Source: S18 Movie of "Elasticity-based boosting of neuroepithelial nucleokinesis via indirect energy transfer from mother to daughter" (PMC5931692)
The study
The authors use live imaging, mechanical experiments and simulations in the embryonic mouse cerebral wall to ask how neural progenitor cells, which divide at the apical surface, and their daughters move their nuclei and cell bodies (somata) along the apical-basal axis.

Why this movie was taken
It tests the role of the tissue around newborn daughter cells. A cultured embryonic day 13 mouse cerebral wall is stained with FM4-64, which labels cell boundaries; the display looks contrast-inverted, with stain dark (not stated). Left panel: control. Right panel: ablation, in which a 365-nm laser was applied at 15 points in a circle around a pair of daughter cells within 5 min after cytokinesis, aimed at the surrounding process-rich space and not at the daughters. Both are face-on horizontal sections 5 µm from the apical surface, so apical-basal movement is along the viewing axis. Frames are 5 min apart; the printed clock runs from -10 to 80 min. What time zero marks is not stated. No scale bar is visible.

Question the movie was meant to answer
Does laser ablation of the surrounding space affect the position of the daughter cells' somata over time, compared with control?

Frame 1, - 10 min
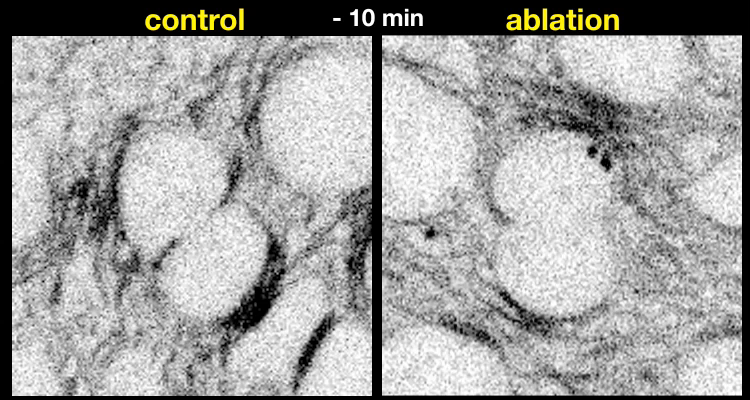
The embryonic cerebral wall is a pseudostratified epithelium in which each neural progenitor spans from the ventricular (apical) surface toward the basal side by thin processes. From other work, nuclei move basally after division and return apically to divide, where the cell rounds up and must make room among its neighbours' slender apical processes. Daughters then leave the surface, either by their own cytoskeletal motors or because the tissue around them pushes. This experiment probes the second possibility: damaging the process-rich surroundings while sparing the daughters should alter their departure if those surroundings supply force. In this section, 5 µm deep, a soma moving along the apical-basal axis would change its cross-section or leave the plane.

Now both progenitors are in cytokinesis. In the control, FM4-64-stained membrane cuts in from both sides, leaving an unstained gap between two round lobes; in the ablation sample, a notch is clear on one flank and the lobes still look continuous, so this cell may be slightly earlier. Stained membranes curve tightly around both pairs, consistent with neighbouring processes packed, perhaps compressed, against the rounded cells. With division apparently incomplete, the ablation sample is presumably still untreated, so it serves as its own baseline.

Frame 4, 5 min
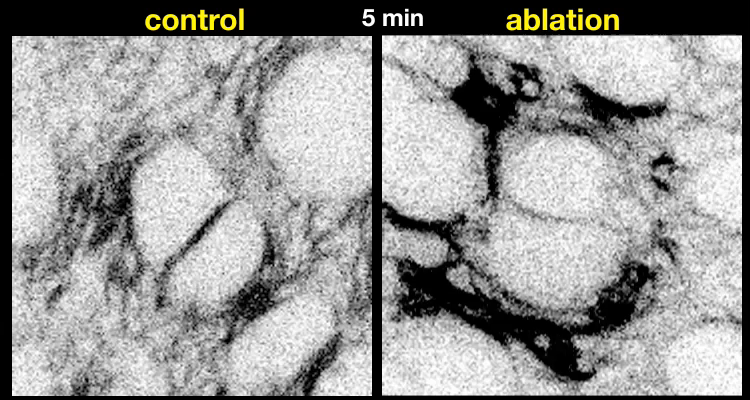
Both progenitors finish cytokinesis, and the tissue around the two daughter pairs now diverges. FM4-64-stained membrane spans each pair by -5 min. At 0 min heavily stained material rings the ablated pair; a companion movie of the same pair shows that image is under a minute after the laser. The main response is collapse of the process-rich space: the large soma beside the pair moves in until the belt of processes between it and the upper daughter, about 3 µm wide, is a thin dark seam roughly 1 µm across. Intact processes thus appear to hold somata apart. Staining thickens by 5 min, with ring-like profiles: ruptured processes probably let dye reach internal membranes and are breaking into vesicles or blebs. Part of the surround stays pale, so damage is patchy. Both daughters keep clear interiors and a thin shared membrane, suggesting they were spared.

The control daughters lose their mitotic roundness and press together along a straightened interface, as if squeezed by intact neighbours; the smaller one's section falls from about 44 to 26 µm². In the ablated pair only the lower daughter, nearest the heaviest damage, widens, from about 8 to 9 µm; the upper flattens slightly. Released compression could explain this, but so could photodamage swelling or a shift along the viewing axis. All four daughters remain at this depth.

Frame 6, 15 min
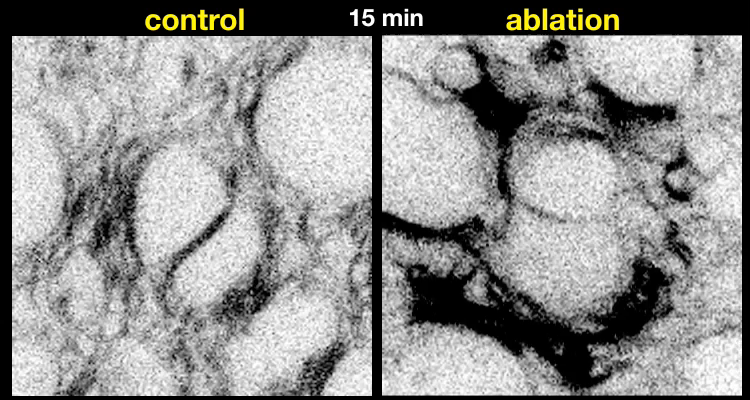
All four daughter somata stay at the 5-µm level, so neither pair has yet clearly moved basally. The control daughters keep similar-sized profiles, but their straight interface bends into a shallow S and the larger daughter smooths from angular to oval. The angularity I attributed to squeezing was therefore partly transient; intact processes still wrap the pair closely, so confinement remains plausible but unproven.

Around the ablated pair, damage continues to develop: the stained mass thickens beside the larger daughter, and a ring-like profile on the opposite flank opens wider, probably a swelling bleb or vesicle. The smaller daughter's clear profile shrinks modestly by 15 min as a stained band appears along its outer edge, while the larger daughter stays broad. That could reflect debris or processes filling in, reshaping, or a slight shift along the viewing axis. The larger daughter's interior looks slightly darker, so mild dye entry or scattered signal from the debris cannot be excluded.

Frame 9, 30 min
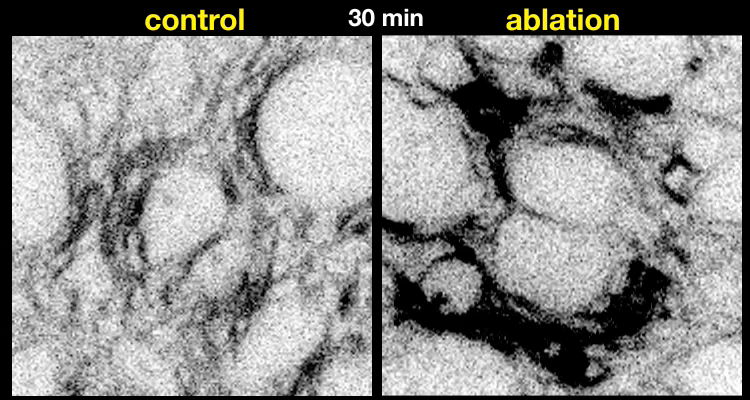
The control daughters now appear to be leaving the 5-µm level, while the ablated pair stays. From 20 min onward, the smaller control daughter narrows to a faint, slanted sliver and its sibling's clear profile contracts more modestly, so departure is asynchronous. A large rounded neighbour keeps its full cross-section, which argues against focal drift. The expected direction is basal, leaving a thinner apical part of each cell in this plane, though the section cannot show direction. FM4-64-stained processes layer more thickly around the shrinking larger daughter, as if closing into vacated space; they could be pushing the somata out or passively following them.

Both ablated daughters keep broad profiles. The larger becomes more compact and rounded, while the smaller widens again, so its earlier shrinkage was not the start of departure. A large round bleb or swollen process expands in the damaged zone by 25 min. Retention fits lost lateral push, but photodamage to the daughters remains possible, despite no obvious progressive dye entry.

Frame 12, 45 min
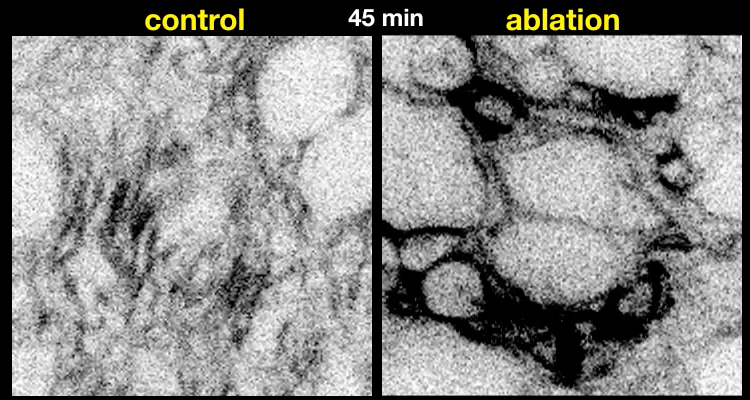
The control daughters are leaving the 5-µm level one after the other, while the ablated pair remains. The smaller control daughter, still a small pale oval at 35 min, can no longer be distinguished from 40 min. Its sibling lags: its outline blurs among slanted FM4-64-stained processes, but its pale section is still roughly half its size just after division, so its soma is only partly out of this plane. The large rounded neighbour was evidently a mitotic progenitor: it elongates by 40 min and is two-lobed by 45 min. A division still visible here means this plane remains at mitotic depth, strengthening the case for true departure, presumably basal. It also shows a crowded surface, where departing daughters probably free space for arriving mitoses.

Both ablated daughters keep broad, clear profiles separated by a thin interface; the larger flattens into a wider oval, so they change shape without leaving. Around them, rounded compartments open within the heavily stained debris, probably swelling blebs or vesicles. Persistent retention fits loss of push from the surround, but injury to the daughters' own motility, or obstruction by swollen debris, could also hold them.

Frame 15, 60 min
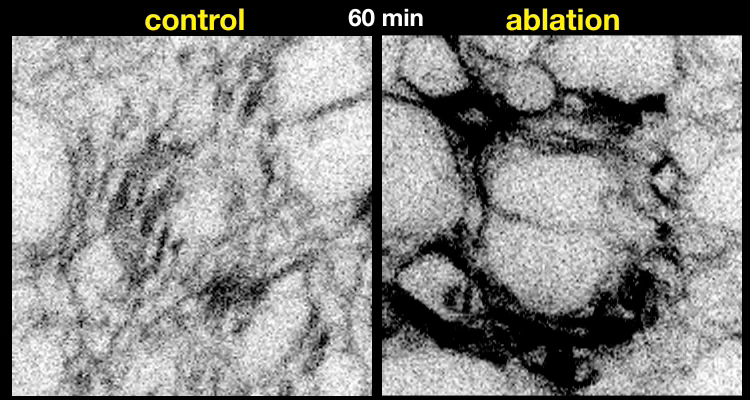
The control pair's departure is well advanced, while both ablated daughters still hold their somata at the 5-µm level about an hour after the laser. The remaining control daughter shows a sharp pale oval at 50 min, then contracts by 55 to 60 min to an indistinct patch of about 12 µm², near a quarter of its section after division, among slanted FM4-64-stained processes. Such a profile would fit the thinner apical part of a cell whose soma has moved basally. Nearby, the dividing progenitor completes a stained membrane between its own daughters, confirming that this plane still holds newborn cells.

The ablated daughters stay broad but reshape: the larger reverses its flattening and rounds out. Beside them, the round bleb and its smaller neighbour give way by 55 min to one angular compartment, perhaps by fusion or collapse. Stained debris also thickens around the pair. The daughters thus remain deformable but unexpelled, consistent with a missing push, though injury or obstruction is still possible.

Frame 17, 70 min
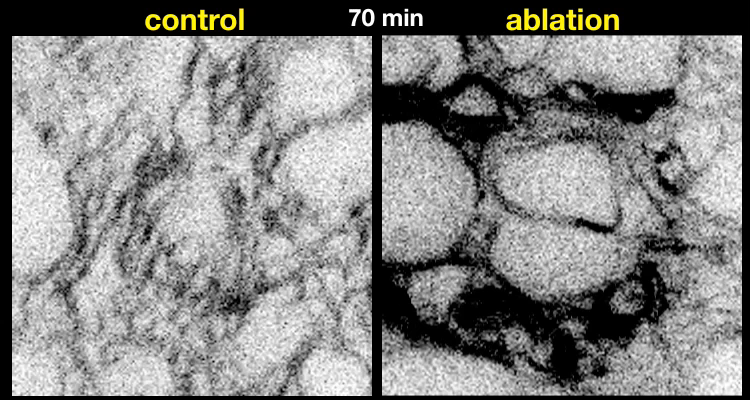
Both ablated daughters still hold their somata at the 5-µm level by 70 min, but they no longer behave alike. The lower daughter's section falls from about 40 to 34 µm² as it flattens, whereas the upper keeps its area while tapering to a sharp corner with a heavily FM4-64-stained edge and a pale wedge beside it. Their shared boundary stains more strongly from 65 min. Dye may be entering as the membranes part, or the boundary may now stand more upright in the plane. Slight displacement or delayed injury could explain the lower daughter's shrinkage, so it is not clear departure.

A neighbour of the ablated pair rounds up and crowds toward it, possibly entering mitosis. If so, this neighbour can still round beside the debris, but it has not displaced the daughters from this level.

In the control, the pale profile among the wrapped processes becomes clearer and slightly larger than at 60 min, so departure is not a steady one-way shrinkage. It is probably the remaining daughter's apical part, though another arriving cell is possible. Nearby, the two newer daughters stay side by side, the upper one a little smaller than at 60 min.

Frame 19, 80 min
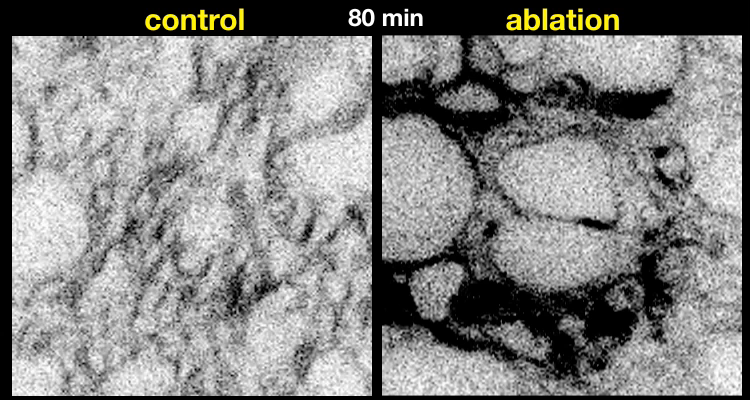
Both ablated daughters keep their somata at the 5-µm level through 75 min, the last independent view of them: the ablation picture shown at 80 min repeats the 75-min one. The lower daughter flattens further, to about 29 µm², so partial or late displacement cannot be excluded; the upper keeps its section, about 36 µm², while its pointed corner blunts and its outer membrane becomes less distinct. Strong FM4-64 staining persists at one end of their interface. Their interiors have darkened slowly along with neighbouring somata, the lower slightly more, giving no clear sign of lysis. Their large round neighbour has not divided, so its mitotic state remains unproven.

In the control, the pale profile among the wrapped processes is still present at 75 min and contracts to about 10 µm² at 80 min, which better fits a remaining daughter's apical part than an arriving cell. Both newer daughters are slightly smaller, without clear departure of either.

Overall, damaging the surround is associated with prolonged apical retention, as expected if neighbouring processes help push daughters basally. This single pair cannot exclude injured motility or obstruction by debris, and the plane shows neither force nor direction.

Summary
Embryonic cerebral-wall progenitors divide at the apical surface among densely packed processes, and their daughters normally vacate that zone. Both progenitors are in cytokinesis at -10 min, and FM4-64-stained membrane spans each pair by -5 min. At 0 min, under a minute after the laser, heavily stained material rings the ablated pair and the process-rich space collapses: a neighbouring soma closes in from about 3 to 1 µm. The damage is patchy and lasting.

The control daughters press together by 5 min, when the smaller one's section has already dropped from about 44 to 26 µm², then leave the 5-µm level one after the other. The smaller is indistinguishable by 40 min; its sibling is still about half its early size at 45 to 50 min and falls to about 12 µm² by 60 min. A small pale profile, probably its apical part, fluctuates there to 80 min. A nearby progenitor divides at 45–50 min, showing that this plane stays at mitotic depth.

The ablated daughters repeatedly reshape, but both keep substantial profiles through 75 min, the last independent view. The upper holds about 30–37 µm² after 5 min; the lower shrinks from about 40 to 29 µm² after 60 min. Intact surroundings may therefore help push daughters basally, although passive support is also possible.

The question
Yes, in this pair: ablating the surround is associated with both somata staying near the apical surface while control somata leave. At 15 min both pairs are present; at 60 and 75 min the ablated daughters retain broad profiles, whereas one control daughter is lost and the other reduced to a remnant. The ablation picture at 80 min repeats that at 75 min and adds nothing.

The movie answers the positional question fairly clearly but only partly explains the cause. It shows one pair per condition at one depth, so basal direction and distance are inferred; in another movie of this study, a labelled pair's section at this depth shrinks as its nuclei move basally. Lost push fits, but injury to the daughters' own motility, obstruction by debris or lost support could also retain them. Clear interiors argue against lysis, not against subtler damage, and the lower daughter's late shrinkage could be delayed departure.

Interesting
Control sisters leave asynchronously. Mouse cortical sisters are known to move basally in sequence, the one inheriting the basal process moving more quickly [PMC4309187]; different fates or uneven local crowding could also contribute. I am fairly confident of the asynchrony, not its cause here. Sparse membrane labelling, three-dimensional tracking and later fate markers would test it.

The pairs diverge by 5 min, long before departure differs: the smaller control daughter's section shrinks sharply, while the lower ablated daughter widens and the upper changes little. Together with collapse of the surrounding space, this could reveal lateral compression released by ablation, or photodamage swelling. My confidence in compression is moderate to low. Volume measurements and equal-dose ablation away from the pair would separate these.

Rounded compartments within the debris swell and later become angular or collapse, such as the large one beside the lower daughter between 45 and 60 min. They may be swollen severed processes or blebs, able to fill space and block movement. The shape change is clear, but their identity is a guess. Sparse cytoplasmic labelling before ablation and electron microscopy could identify them.

